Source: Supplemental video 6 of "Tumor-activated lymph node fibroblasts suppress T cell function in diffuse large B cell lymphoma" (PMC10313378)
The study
The authors use patient samples and a mouse model of diffuse large B cell lymphoma (DLBCL) to study fibroblastic reticular cells (FRCs), the fibroblasts that form the scaffold of lymph nodes, and how they interact with T cells.

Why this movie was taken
It is one of a pair of 3D motility assays. Human CD3+ tumor-infiltrating lymphocytes (TILs) were seeded with FRCs in a 3D matrix gel. Here the FRCs had been conditioned by coculture with primary DLBCL B cells, and the TILs are from the same patient as those B cells; the companion movie uses unconditioned FRCs. Single panel, 3D surface rendering in a bounding box: TILs are purple/magenta; the green network is taken to be the FRCs (colour key not printed). The red arrow is an added annotation. The printed clock runs from 0:00:00 to about 1:28:40 (h:min:s), although the legend gives 3 h of imaging. A scale bar is drawn, but its length is not given.

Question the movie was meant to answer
How do TILs move, and what shape do they have, within a 3D network of lymphoma-conditioned FRCs?

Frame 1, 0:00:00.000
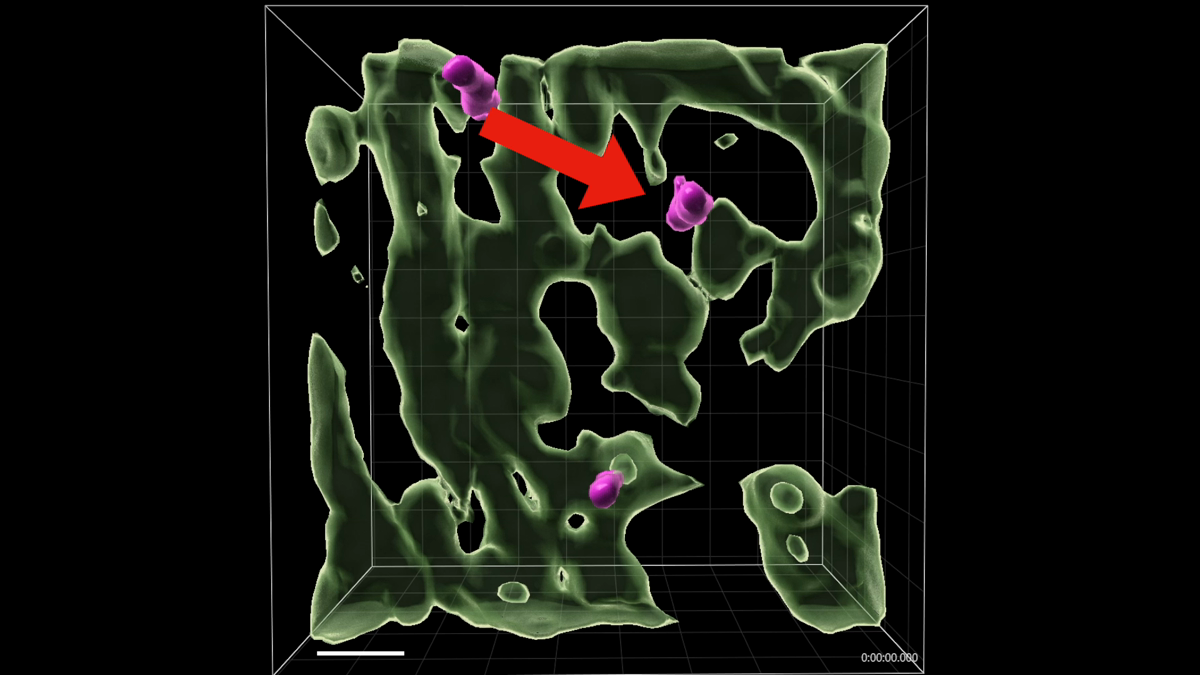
Fibroblastic reticular cells (FRCs) build the scaffold of the lymph node's T-cell zone, and here they form broad, joined strands and sheets around open gel-filled spaces. In healthy nodes, T cells crawl over such networks in an amoeboid way: actin pushes out a leading edge, myosin squeezes the rear forward, and FRC-derived CCL19 and CCL21, acting through CCR7, promote the movement, with ICAM-1 as one possible foothold. A motile T cell is therefore usually elongated and polarised, whereas a stalled one tends to round up.

These FRCs were conditioned by lymphoma B cells, and the T cells come from the same patient's tumour. The experiment asks whether that exposure changes how the scaffold supports T-cell crawling, through altered chemokines, adhesion, inhibitory signals or simply geometry.

At the start, three TILs are clearly visible, sparse against the network. One is stretched and lobed beside an upper FRC strand, suggesting polarity; the arrowed TIL is more compact, with a short protrusion, and sits in a gap beside an FRC lobe; the third is a small ovoid that appears to lie against the lower sheet. The TILs thus begin with mixed shapes, but surface rendering smooths fine protrusions, and neither speed nor true contact can be judged from one view.

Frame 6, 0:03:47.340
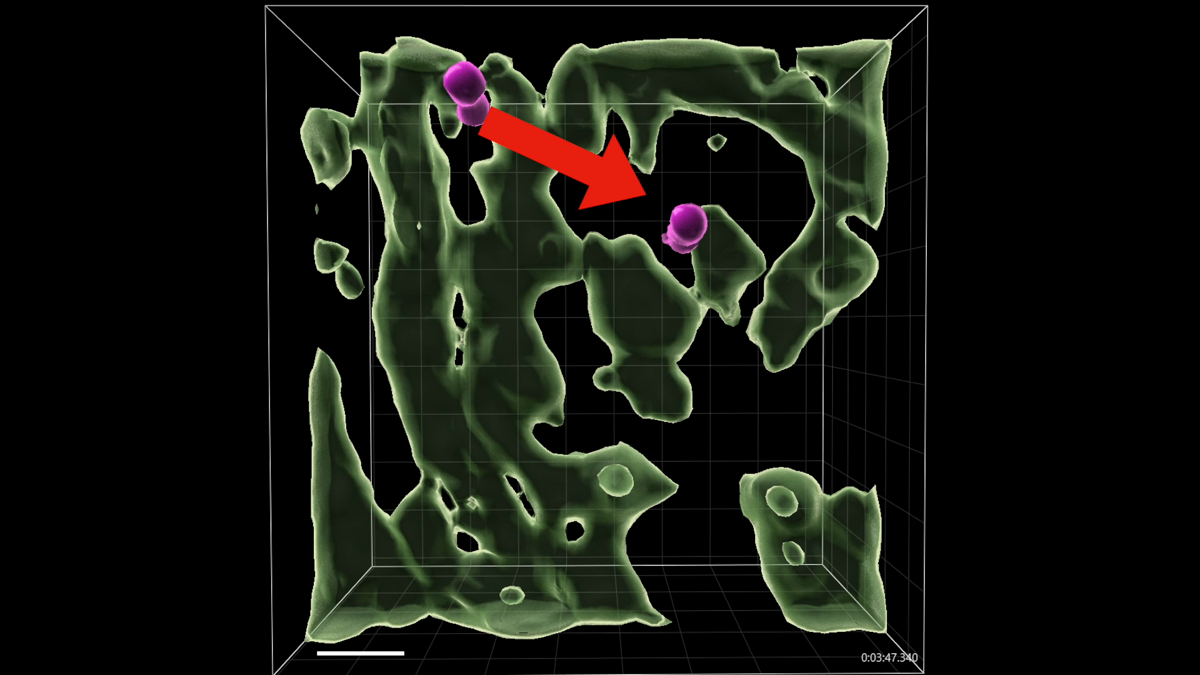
The two TILs that remain visible change shape more than they travel. The arrowed TIL has lost its upward protrusion and now has a rounder body with a small bleb-like or uropod-like bump on the opposite, lower side. Its body has shifted by only about half a cell width and stays beside the same FRC lobe. The upper TIL gathers its stacked lobes into a rounder upper body with one smaller lobe below, almost in place and with hardly any change in visible length, though the arrow hides its lower tip. Actin protrusions are probably being extended and retracted without enough traction or sustained polarity to carry the cells forward. In healthy nodes, T cells average 10–15 µm per minute (PMC4755752), enough to cover several cell lengths in this time, but one time step could hide an out-and-back excursion or movement in depth.

The third TIL is no longer visible; it may have crawled out of the imaged volume, or its signal may have fallen below the rendering threshold.

The FRC scaffold keeps its overall layout. The bridge from the lobe to the neighbouring strand has opened, through FRC retraction or simply a thin process lost in rendering.

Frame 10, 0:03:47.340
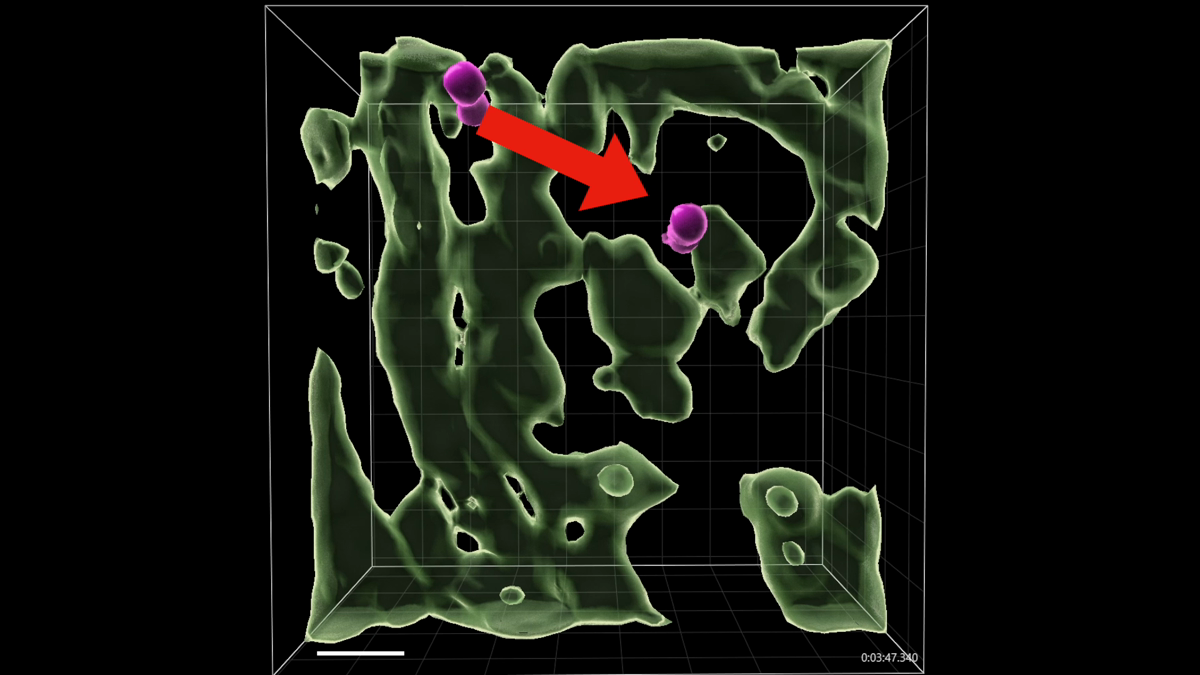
No biological time passes here: the printed clock stays at 0:03:47, and both TILs and the FRC scaffold are the same rendered time point. The TILs' stillness therefore says nothing about whether they have stalled. The evidence for poor displacement still rests on the single step from time zero, in which both cells changed shape while staying near their starting places. Whether the arrowed TIL turns its small lower bump into a stable rear and crawls away from the FRC lobe, or keeps reshaping on the spot, can only be judged at the next recorded time point.

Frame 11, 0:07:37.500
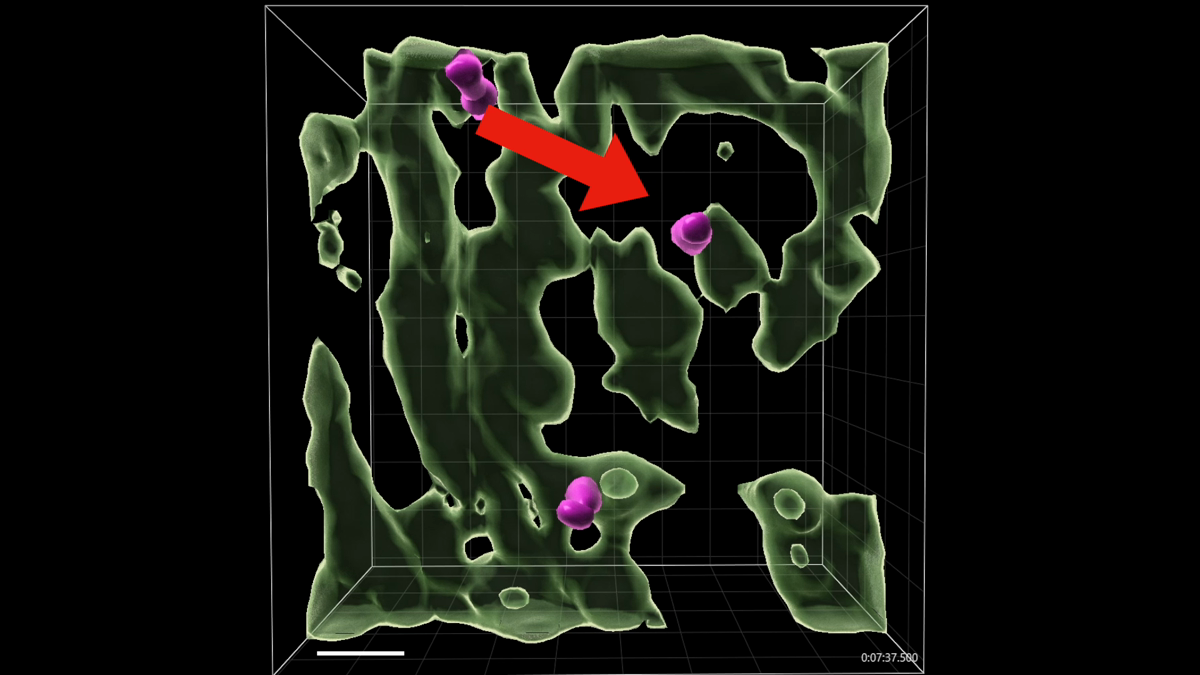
The two tracked TILs keep remodelling their bodies with almost no net travel, so a second recorded step supports weak translocation despite an active cortex. The arrowed TIL has pulled in its lower bump and become a compact, overlapping two-lobed body beside the same FRC lobe; its small shift is close to the scaffold's own. That bump therefore did not mature into the rear of a crawling cell. The upper TIL narrows its upper body and deepens its waist nearly in place, with its visible length almost unchanged. Contractile cycles without sustained polarity or grip could explain this, as could tethering to FRCs or squeezing through a narrow gap.

A bilobed TIL now appears over the lower FRC sheet. It may be the earlier third cell reappearing or a newcomer, so its path is unknown.

The FRC lobe is again linked to its neighbouring strand, so the earlier opening was probably a thin process near the rendering threshold rather than lasting retraction.

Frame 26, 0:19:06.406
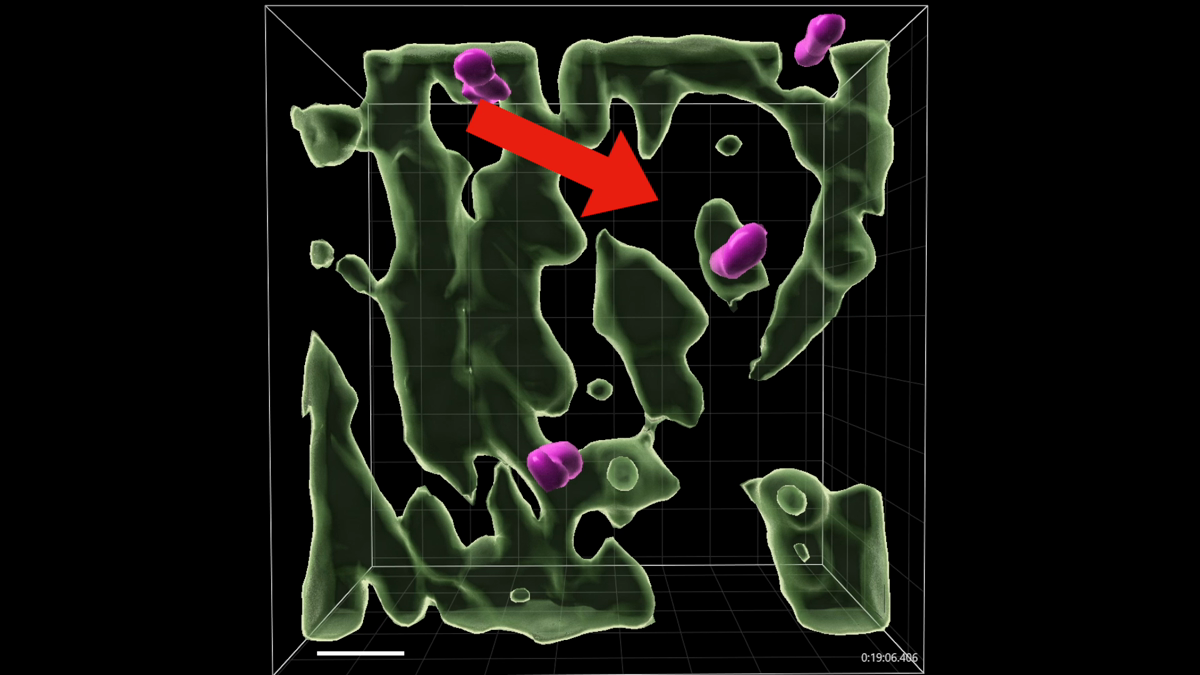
The arrowed TIL makes its first clear move, about one cell length, nearly all of it within the last recorded step. It smooths into an ovoid, then draws out a thin tail away from the FRC lobe while hardly travelling, and by 0:19 is an elongated body overlying that lobe. The tail pointed at roughly right angles to the later shift, so it could have been an old uropod, a releasing adhesion or a failed side probe; renewed actin-driven polarity toward the lobe probably made the move. Overlap suggests, but cannot prove, crawling on the FRC.

The lower TIL shifts nearly one cell length while staying bilobed. The upper TIL extends and withdraws a thin process almost in place, and a TIL newly seen at the upper corner stretches and shortens with little travel. A small, narrow-waisted TIL shows at 0:11 just below the lower FRC lobe and is gone at 0:15, having either passed through or faded from the rendering. Motility is therefore possible but slow and intermittent, which weakens the idea of a fixed tether for every cell.

FRC gaps widen stepwise in the lower sheet, and the lobe separates from its right-hand strand for two consecutive time points. FRC retraction or thinning signal could explain both.

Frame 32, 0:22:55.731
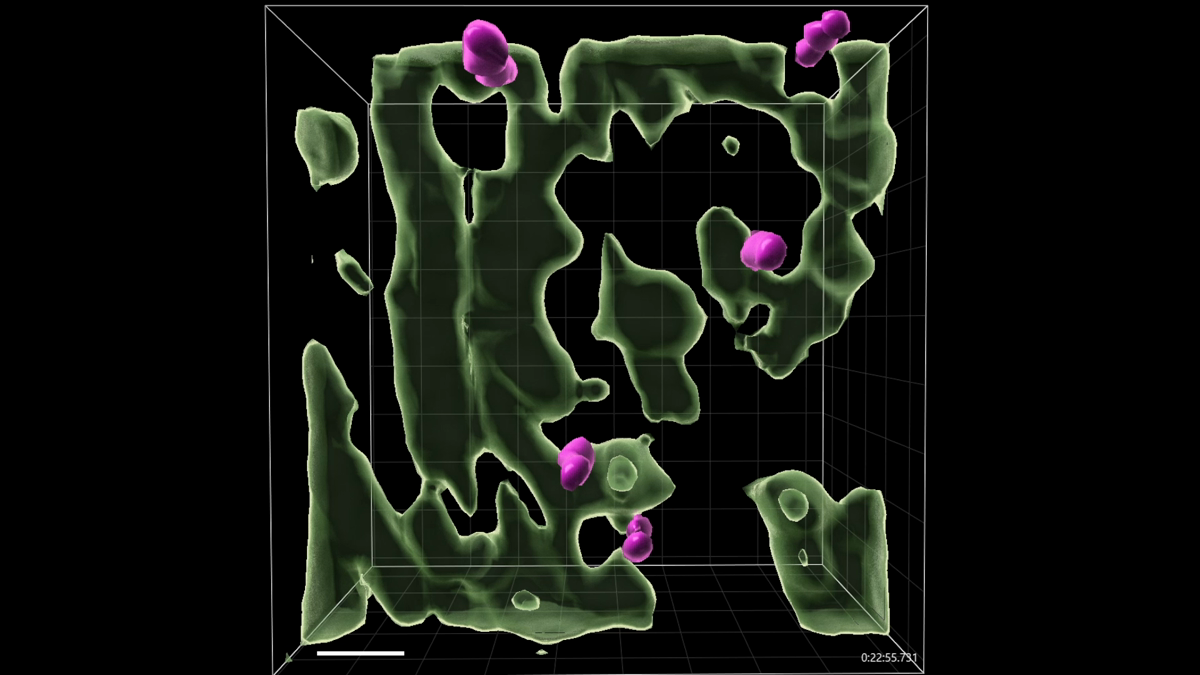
The arrowed TIL stops extending and rounds up, so its polarised move gives way to another pause-like shape. It shifts only about half a cell length, from over the FRC lobe to the lobe's edge facing the right-hand strand. Cortical actomyosin has probably pulled in its front and rear, although an elongated cell turned end-on would look similar.

The lower TIL reorients and edges about a third of a cell length toward the neighbouring FRC lobe, still bilobed. The upper TIL shifts about a third of a length and its outline grows by about a third, through movement in depth or a second TIL alongside. The corner TIL becomes three-lobed almost in place, consistent with uneven cortical contraction. A small, narrow-waisted TIL is again in the gap above the lower FRC sheet, where a similar one showed at 0:11 but not at 0:15 or 0:19. One local cell drifting in and out of view would explain this as well as two visitors.

The FRC lobe has rejoined its right-hand strand broadly, so that link is reversible or near the rendering threshold. The opening below the upper TIL has widened.

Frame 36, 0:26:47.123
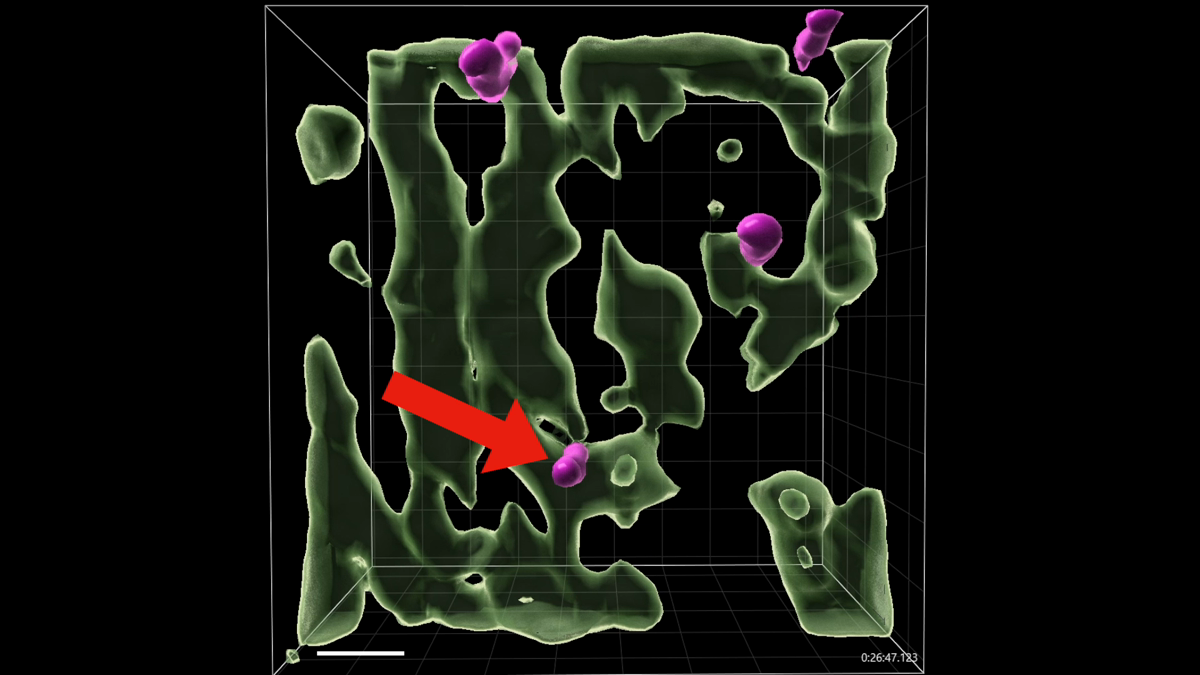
The TILs again spend this interval changing shape rather than travelling. The lower TIL, to which the arrow has now switched, draws in a waist and becomes a clear dumbbell while its centre moves only about a tenth of a cell length, so it stays beside the FRC lobe it had edged toward. A contractile ring of cortical actomyosin, or squeezing through a tight gap, could produce that waist; two touching cells are another possibility.

The formerly arrowed TIL changes from round to a blunt teardrop with its narrow end toward the FRC lobe, a possible weak polarity without a clear advance. The upper TIL becomes three-lobed nearly in place, still much bulkier than at 0:19, so a second TIL could be contributing one lobe. The corner TIL tapers, though its sharp outer edge may be cut off by the volume boundary. The small narrow-waisted TIL is gone again, by an unknown route.

The lower FRC lobe now joins the central FRC body, and a small knob once on the left strand appears on that body instead. A thin process spanning both probably shifted or changed its attachment, but threshold effects remain possible.

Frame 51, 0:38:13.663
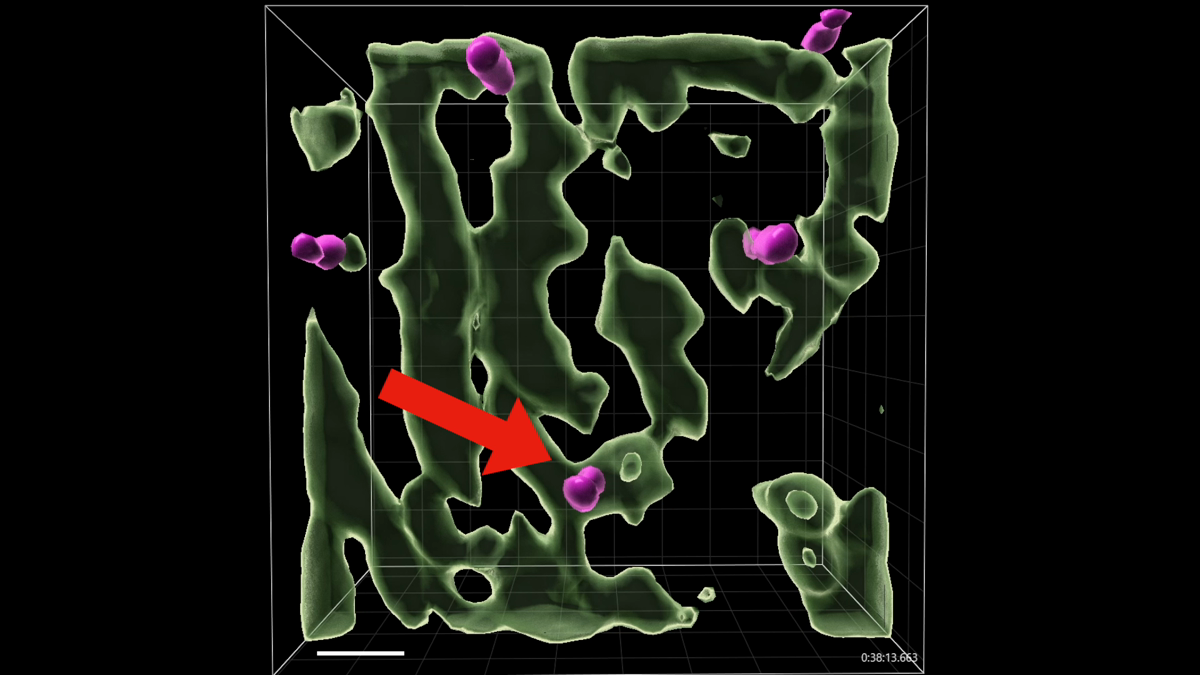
The TILs keep reshaping without sustained travel. The arrowed TIL shortens its dumbbell, loses its waist to become a blunt cone, then turns bilobed again, while its centre moves only about half a cell length along the lower FRC. Because the waist closes without two bodies separating, touching cells look less likely; repeated cortical contraction and relaxation, probably with weak traction, fits better.

The formerly arrowed TIL settles between the FRC lobe and right-hand strand, rounds up, then extends a knobbly end toward the lobe, perhaps probing it. The upper TIL loses its extra bulk, about a third of its outline, becoming an elongated, beaded body at 0:34 and a smooth one at 0:38, almost in place. Elongation alone therefore does not mean crawling here, and a second TIL may have left. A bilobed TIL appears beside the isolated left FRC fragment, its route unknown.

In the lower FRC sheet, one opening widens stepwise and another persists, suggesting retraction or thinning. The central body's knob is gone and one is back on the left strand, weakening my reading of a shifted attachment.

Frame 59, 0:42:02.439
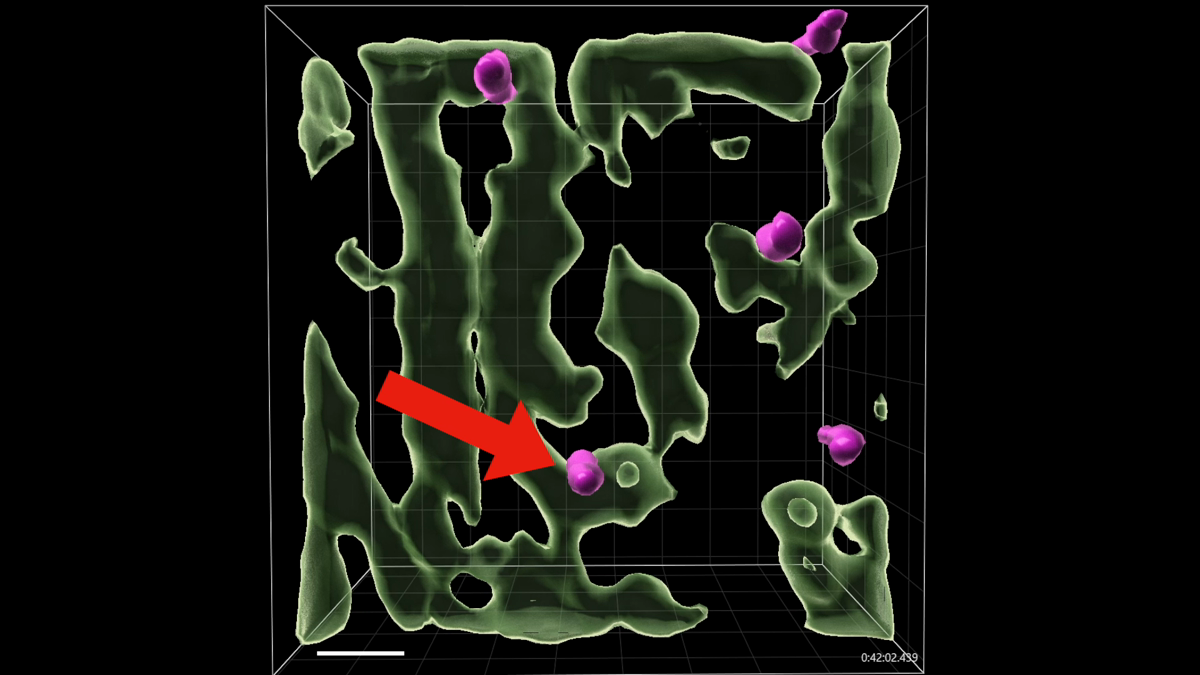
The resident TILs keep reconfiguring in place, and the upper TIL ends its elongated phase without having used it to crawl. It shortens to a rounded body with a small lower lobe, probably as cortical actomyosin pulls its length in. The arrowed TIL stays bilobed but swings its long axis upright, its centre shifting about a third of a cell length over the same FRC. The TIL by the right-hand strand withdraws the knobbly end it had extended toward the FRC lobe, so that contact, if it was probing, did not become a stable leading edge.

The TIL at the left edge is gone, and another, with a short narrow protrusion, appears above the lower-right FRC. Such a long crossing in under four minutes is unlikely, so they are probably different cells.

The left FRC fragment I called isolated now joins the left strand as a hooked process, so it was probably linked by a thin, unrendered bridge. The right-hand strand parts from the upper one, though this could be the same threshold effect.

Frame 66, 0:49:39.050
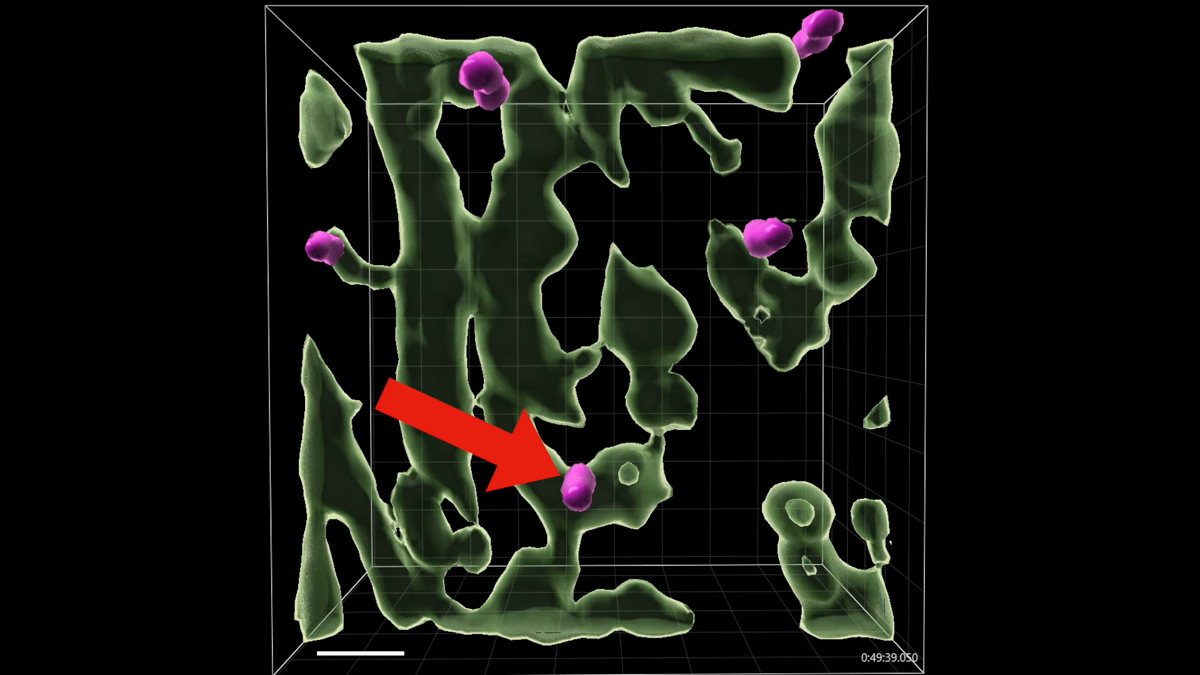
The resident TILs again spend their contractile and protrusive activity on shape change, with little travel. The arrowed TIL first gathers into a compact body with a small finger-like ridge, then smooths into an upright ovoid, its centre moving less than half a cell length over the same FRC. The ridge did not become a leading edge, so traction or stable polarity is probably still lacking. The right-hand TIL swings from upright to lying across the gap, shifting slightly toward the FRC lobe.

The upper TIL briefly forms a much larger, multilobed mass with a long process, then returns to a bilobed body almost in place. That could be a withdrawn protrusion, but the extra bulk also fits a second TIL passing.

The corner TIL is missing at 0:45 and back at 0:49 within a fraction of a cell length of its old place, so a resident cell can probably drop out of the rendering and return. A TIL also reappears at the tip of the hooked left FRC process, where one was seen at 0:38, and may be a similar case.

The central FRC links to the left strand by a thin bridge for two time points while its waist narrows, suggesting modest remodelling.

